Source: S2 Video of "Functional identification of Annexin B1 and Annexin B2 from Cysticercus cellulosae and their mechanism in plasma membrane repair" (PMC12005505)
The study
The authors study Annexin B1 and B2 from the parasite. In one part they put the genes into C2C12 cells (mouse myoblasts), injure the plasma membrane of single living cells with a laser, and film what follows, with or without calcium in the medium.

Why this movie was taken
It shows an ordinary (untransfected) C2C12 cell in medium with calcium, a comparison for the annexin-transfected cells and for cells without calcium. This is the bright-field view; a separate movie (S1) gives the fluorescence view of the FM1-43 dye used to follow membrane integrity. No dye signal is shown here. A 405 nm laser was aimed at a 1–2 µm circular region (100% power, stated damage time 40 s). In the matching figure the arrow marks the injury site; the blue arrow here presumably does too. Single panel, 60× objective, images every 10 s, three before injury. The printed clock (min:s, injury at 0) runs from -00:30 to 06:00. Scale bar 5 µm. Whether this cell was differentiated into a myotube is not stated.

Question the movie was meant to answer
How do an untransfected cell and its surface look before and after laser injury when calcium is present?

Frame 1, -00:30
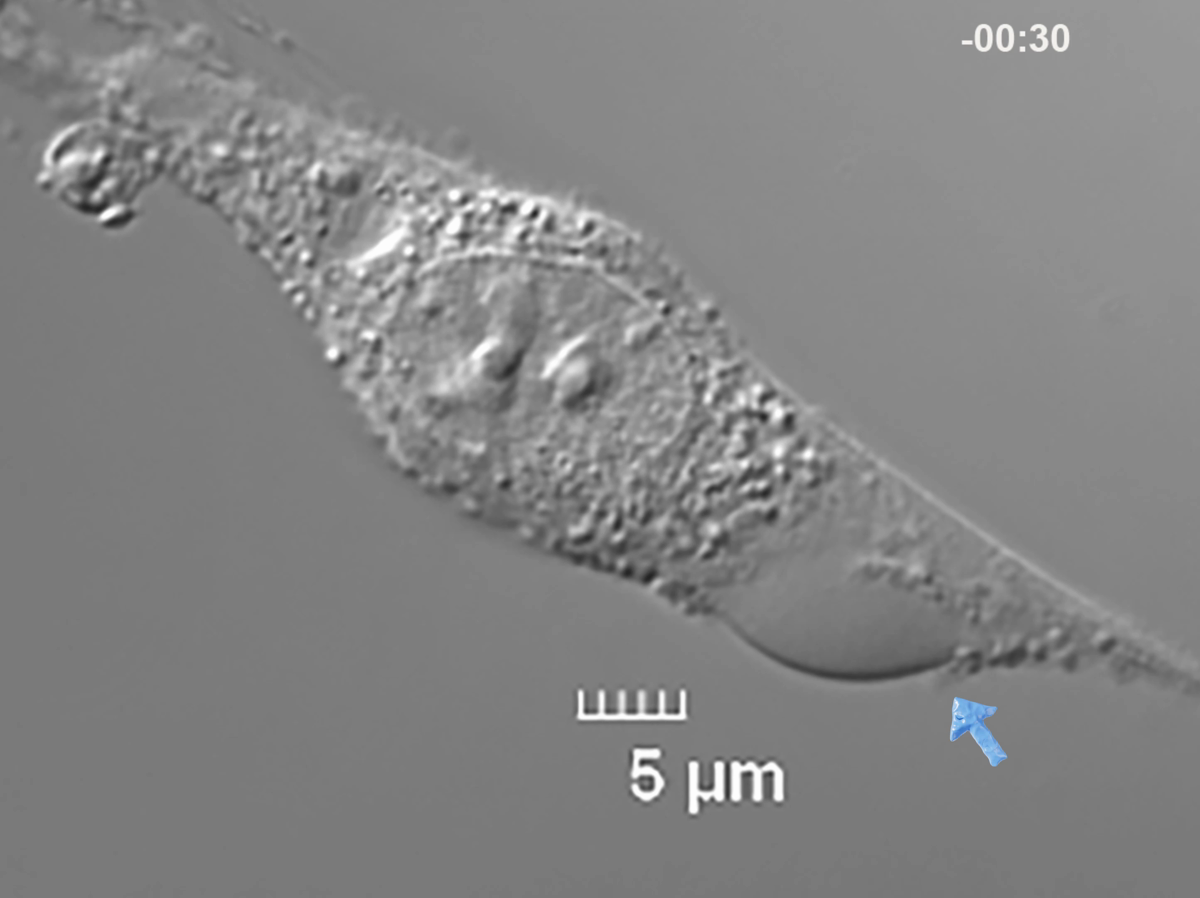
This C2C12 myoblast is intact and has not yet been hit by the laser, so its plasma membrane should still be keeping millimolar calcium outside and submicromolar calcium inside. The cell stretches into two tapering processes, as adherent myoblasts do. Its one visible nucleus has a crisp envelope and two prominent nucleoli, the sites of ribosome production, and refractile granules crowd around it, probably a mix of mitochondria, lysosomes, endosomes and lipid droplets.

The surface is not uniform even now. Beside the arrowed site, the cell bulges outward over about 11 µm as a smooth, clear dome almost free of granules. It resembles a bleb, where membrane has lifted from the actin cortex and filled with cytosol, though an organelle-poor lamella or large vacuole could look similar. Because it precedes injury, it cannot be counted as a response to the laser. A small knobbly rounded body by the opposite process may be another bleb or attached debris.

The laser will test how this membrane copes with a hole. In other cells, inflowing calcium recruits the cell's own annexins and ESCRT-III and drives exocytosis, patching or shedding damaged membrane. Bright-field contrast can show shape and granule changes, but not whether the membrane has resealed.

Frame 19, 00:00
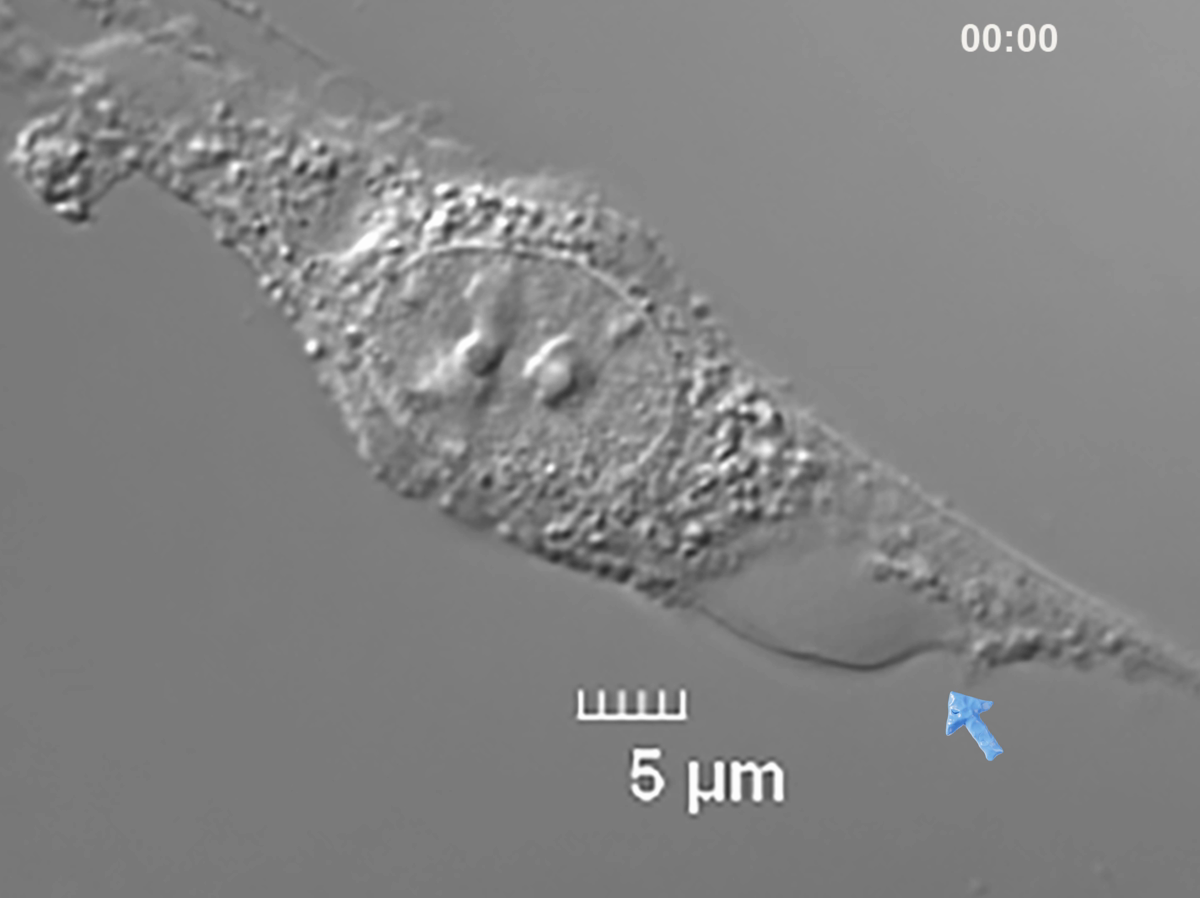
The cell has now been wounded, and the bleb-like dome beside the arrowed site has partly collapsed. After three pre-injury time points with a smooth, convex outline, its flank nearest the arrow is drawn in by about 1 µm and the middle of its free edge by about 0.6 µm. The dome also loses nearly all the optical shading that gave it relief, while the nucleus keeps its contrast. A thinner dome, or cytosol diluted by medium, would do this, so a breach probably let contents escape and local pressure fall; a focus shift may contribute. Calcium-driven cortical pulling is an alternative, and a vacuole or lamella is not excluded.

The response already reaches beyond the wound. The cell lengthens by about 1 µm between the nucleus and the granules just past the arrow, as if a structure holding tension had given way there. Above the nucleus a low, clear rim stands roughly 0.8 µm off the old surface, and faint domes line the upper edge of the far process, so distant blebbing has begun. If the stated 40 s exposure came before this image, these changes had time to develop. The nucleus and nucleoli persist and granules have not streamed toward the wound. Whether the hole remains open cannot be judged.

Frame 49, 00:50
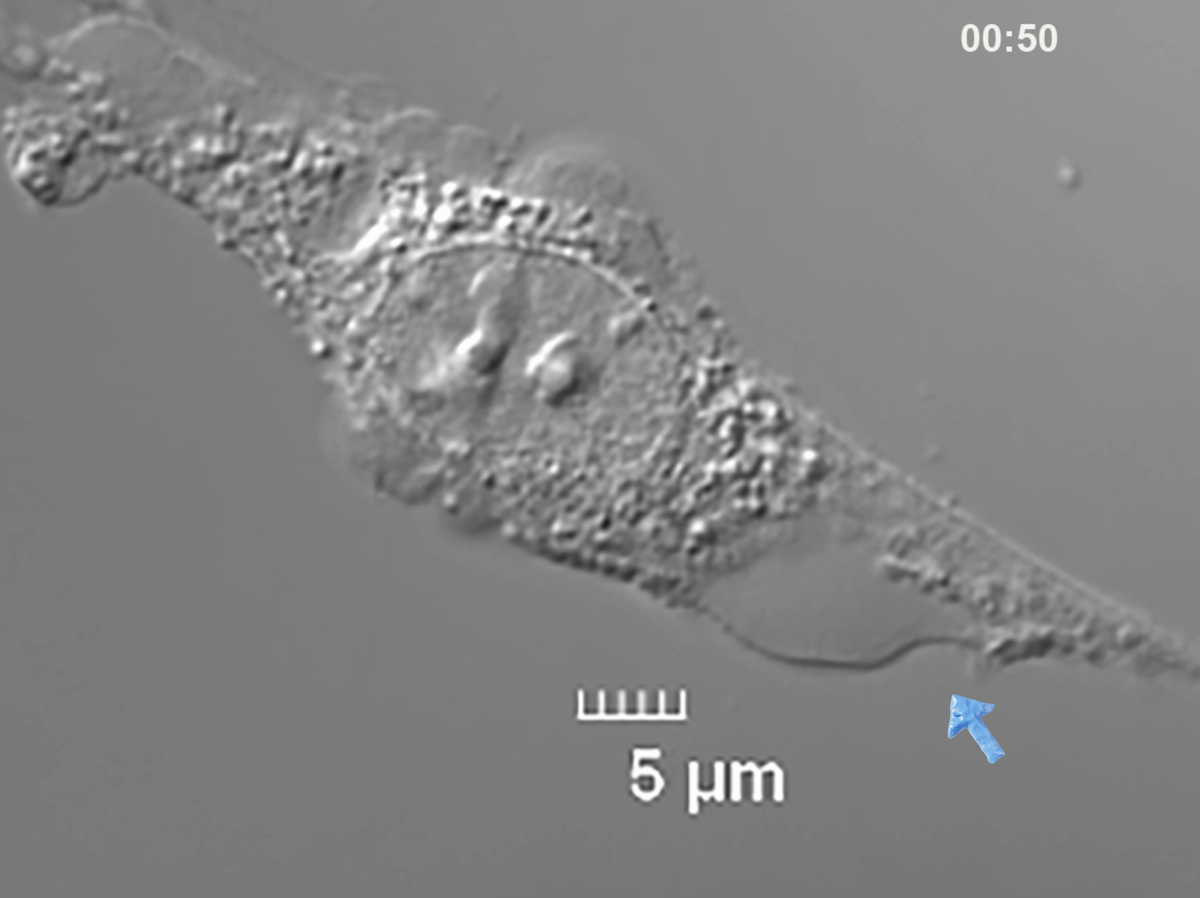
The injury response is now at its strongest, and blebs are swelling from the cell surface far from the wound. The clear, granule-poor dome above the nucleus, some 27 µm from the arrow and only a low rim at 00:00, has risen by a further 1.8 µm and is 6–7 µm wide. It rose by roughly 0.4 µm every ten seconds until 00:40 and by only about 0.2 µm in the last ten. Lower bulges rise on the opposite flank, and the domes along the far process become clearer. The rounded body there develops a clear bubble at its inner side, which favours living, blebbing cytoplasm over debris.

Such blebs form where membrane detaches from actin and pressure pushes cytosol in. Incoming calcium could drive this by activating myosin and calpain, which cuts membrane–cortex links; sodium and water entering through the hole could add swelling. Direct laser stress is another possibility.

The wound-side dome changes shape more than volume: its flank nearest the arrow sags by another 0.4 µm while the side toward the nucleus bulges out by a similar amount. The stretch between nucleus and wound grew by a further 0.4 µm, peaked near 00:40 and is just starting to reverse. Granules and nucleoli largely hold position, arguing against gross rupture. Continued swelling cannot show whether the hole is open.

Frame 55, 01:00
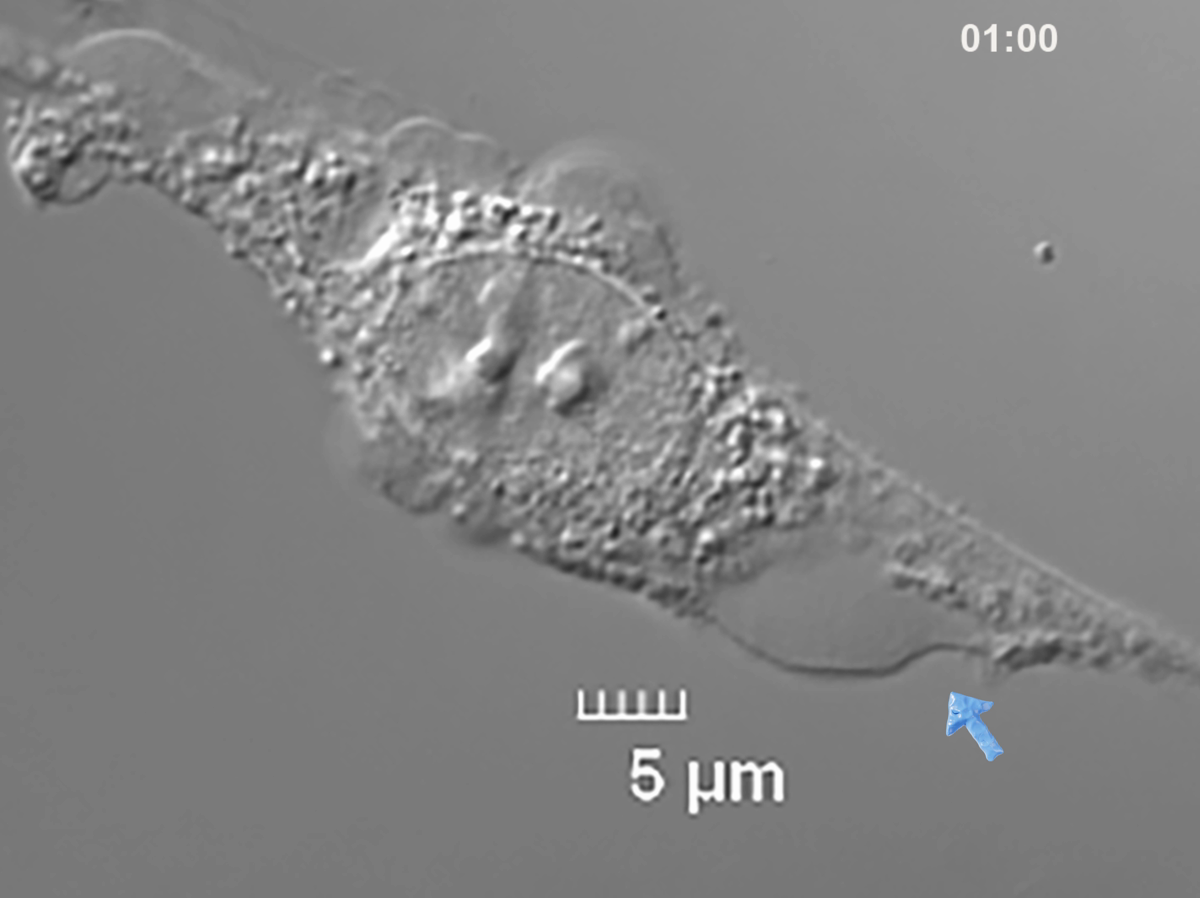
The cell's blebbing has nearly run its course, and shortening has begun. Over these ten seconds the dome above the nucleus rises by only about 0.1 µm and spreads sideways by perhaps 0.2 µm, while its neighbouring low blebs show clearer, rounder edges. The bleb remains largely granule-free, so a little cytosol is probably still entering, but against rising resistance from stretched membrane or new cortex. In other cells, bleb retraction begins once actin and myosin reassemble there; none is visible yet.

Granules on both sides of the nucleus move closer to it, by about 0.15 µm along the far process and 0.1 µm beyond the wound, so the stretch that followed injury is being reversed. Calcium-activated myosin could pull in this way. The rounded body at the far end does not follow: it falls about 0.5 µm further behind, as if still anchored to the dish while the cell draws away, although its changing shape makes this less certain.

The dome beside the arrow holds its indented outline, neither sagging clearly nor refilling. That suggests local forces have balanced, which could follow resealing or simply pressure loss through a persistent hole. The nucleus and nucleoli keep their form.

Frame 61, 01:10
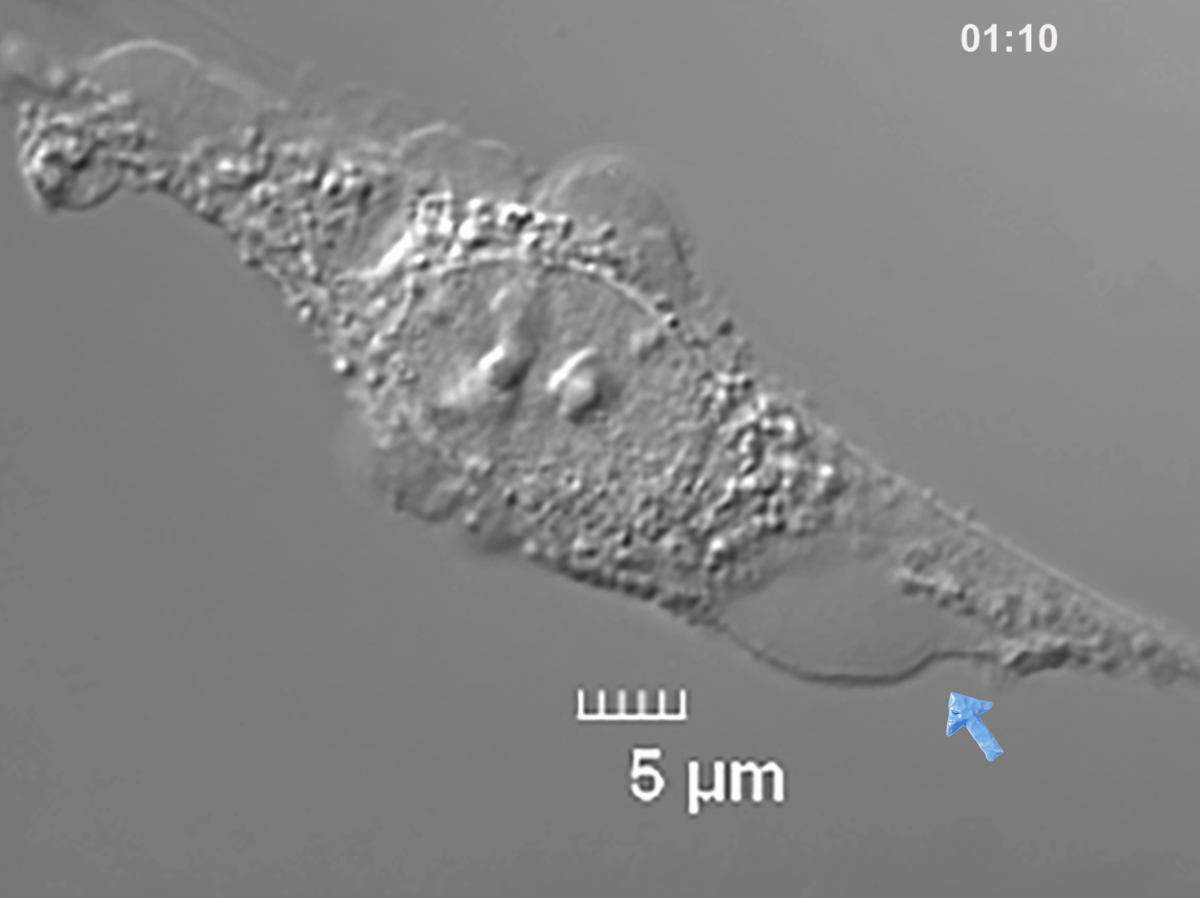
The cell is shortening steadily while its largest bleb, above the nucleus, creeps outward. Measured against the nucleoli, this bleb's top rises by less than 0.1 µm and its side spreads by about 0.2 µm, similar to the previous ten seconds. Its rim looks crisper and more evenly curved, as expected of membrane under outward pressure, although a slight focus change could sharpen it too. Its interior remains almost free of granules, so the pressure driving cytosol in is probably now only slightly above the resistance of the membrane.

The granules of the far process and those beyond the wound each close in on the nucleus by about 0.2 µm. A shared slide of the whole cell cannot bring both ends closer, so this is real contraction or yielding adhesion. The rounded body at the far end still trails, keeping its distance from the nucleus while the process shortens behind it, so the neck between them is probably being stretched.

The smaller blebs and the bulge on the opposite flank mostly move with the cell. The dome beside the wound keeps its indentation, and the nucleus and nucleoli are unchanged, giving no sign of further collapse or of visible recovery.

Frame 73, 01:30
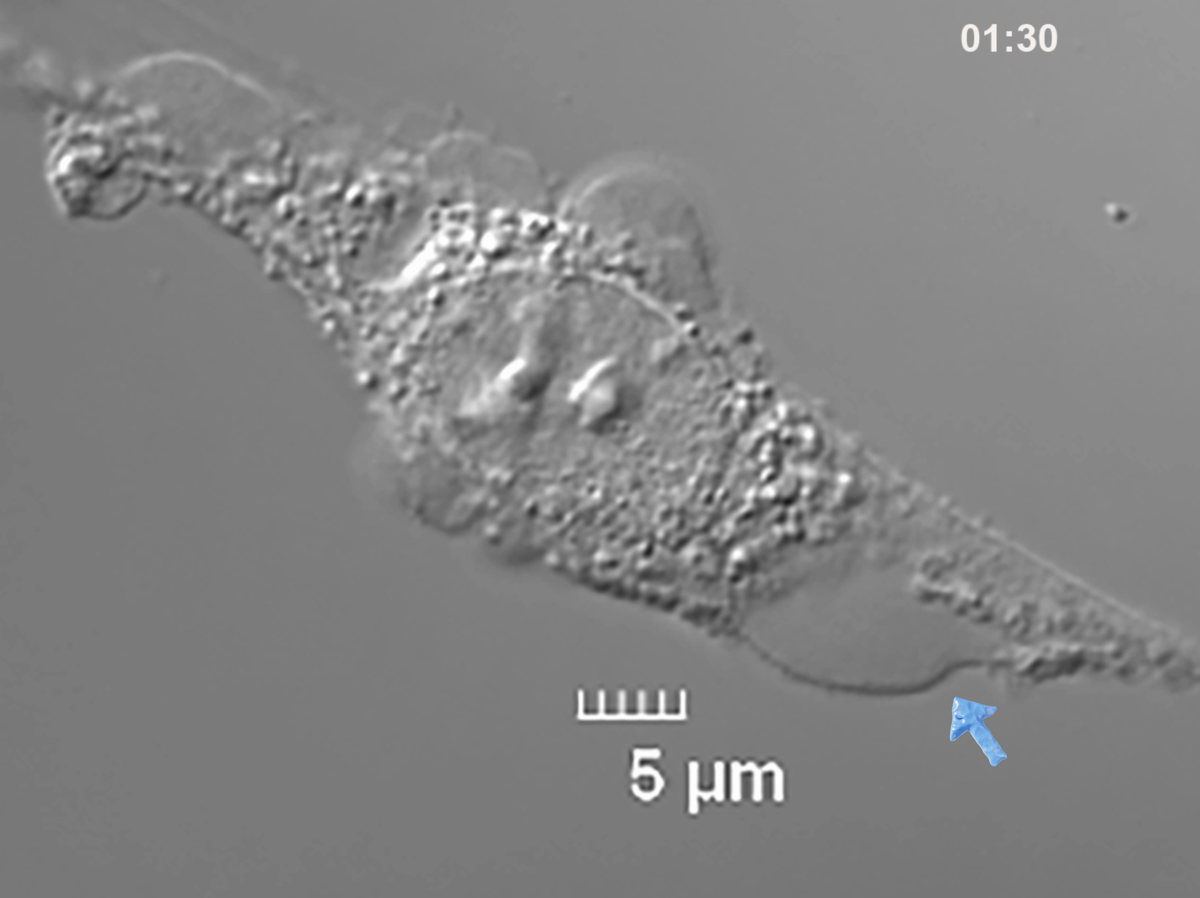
The cell's largest bleb, above the nucleus, now seems to be nearing a balance. Measured against the nucleoli, its top rises by only about 0.1 µm over these 20 s, and its sideways spread is about 0.2 µm. Pressure driving cytosol in has probably dropped close to the resistance of the stretched membrane and whatever cortex has formed under it, although contraction has not begun to pull the bleb back. The smaller blebs also persist without clear growth or retraction.

The cell keeps shortening at an even pace. Granules of the far process close on the nucleus by about 0.2 µm and those beyond the wound by about 0.3 µm, half a micrometre in all, while the whole cell also slides, perhaps with stage drift. The rounded body at the far end still lags, and the gap between it and the process granules remains wider than before the shortening began, so it is probably still held by its attachment. Calcium-activated myosin is a plausible source of the pull. The wound-side dome keeps its indentation and the nucleus stays intact, so the surface is stabilising without visibly recovering; resealing remains undetermined.

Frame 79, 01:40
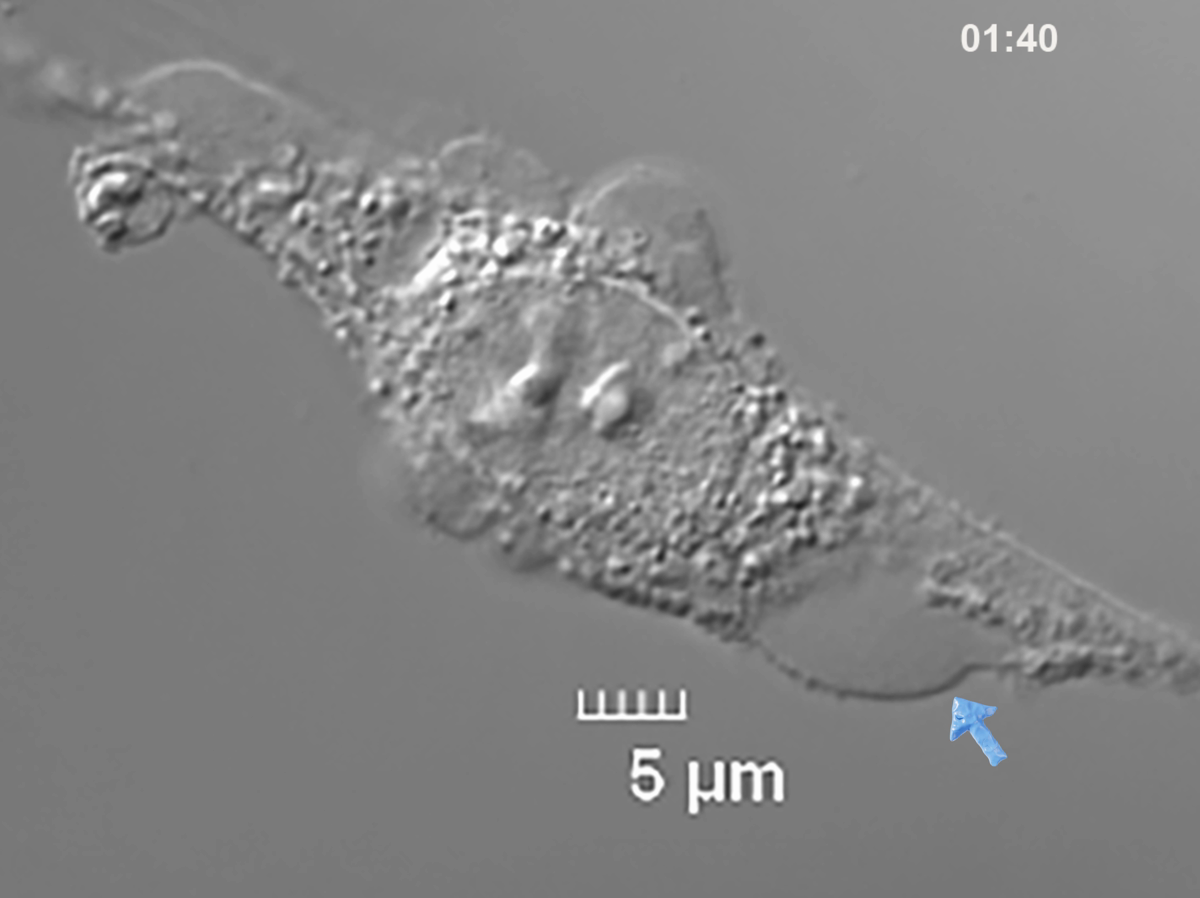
The rounded body at the tip of the far process has sprung back toward the cell. In ten seconds it moves roughly 1.1 µm closer to the nucleoli, after lagging behind while the cell body drew away. The granules of the process a few micrometres further in close by only about 0.2 µm, and those beyond the wound by about 0.1 µm, so this is a local recoil, not a sudden contraction of the whole process. An attachment that was holding the body has probably let go, allowing the stretched neck to shorten elastically; it now also separates more clearly from the strand and clear dome beside it. Calpain cutting focal-adhesion proteins, or simply the sustained pull, could free it, though neither is visible. The body also turns as it moves, and a focus change may exaggerate the distance.

Behind this event the cell continues its slow shortening, little faster than before. The large bleb above the nucleus keeps its height and outline, which supports the balance inferred earlier. The smaller blebs persist, and the wound-side dome remains indented without refilling. The nucleus stays intact, with resealing still undetermined.

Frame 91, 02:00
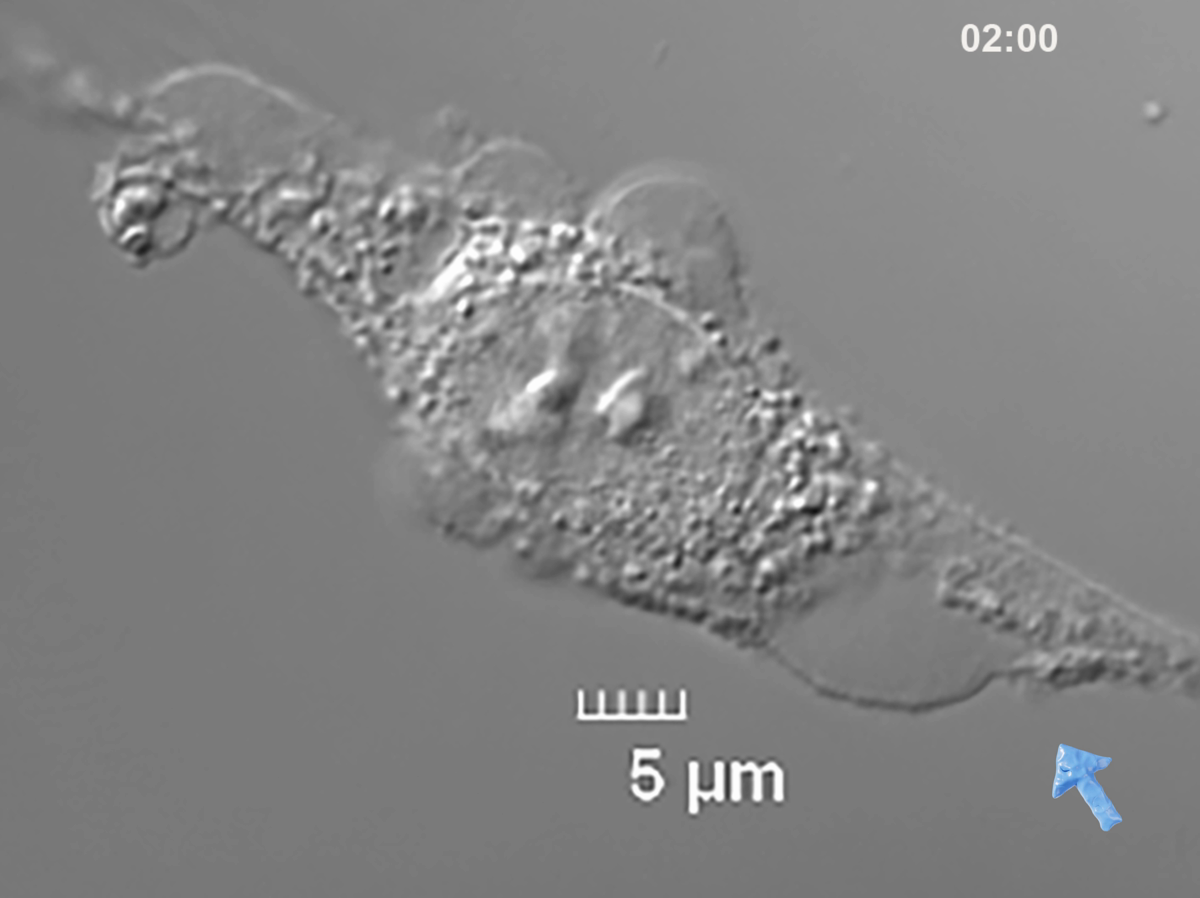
The dome beside the wound has begun to refill. Measured from its own base, its free edge pushes outward by roughly 0.3 µm and its wound-side flank by about as much, so its flattened outline becomes rounder. Most of the gain at the free edge comes in the first ten seconds, and it is kept. Something is again pushing this membrane out, which fits a hole that has closed or narrowed. Cytosol squeezed in by the contracting cell, or water entering through a persistent leak, could also do it. The shading the dome lost on injury has not returned with its shape, so the fluid filling it may be dilute; resealing is not shown.

The far process still shortens: its granules close on the nucleus by about 0.2 µm, and the rounded body, now free of its earlier hold, follows by another 0.5 µm. The large bleb gains about 0.1 µm. Beside it, the two small blebs whose outlines were separate at 01:10 are merging under nearly one arc, so their contents have probably joined as the membrane between them peeled off the cortex. A knobbly body about 1 µm across comes into view next to them, perhaps a new bleb or vesicle. The nucleus remains intact.

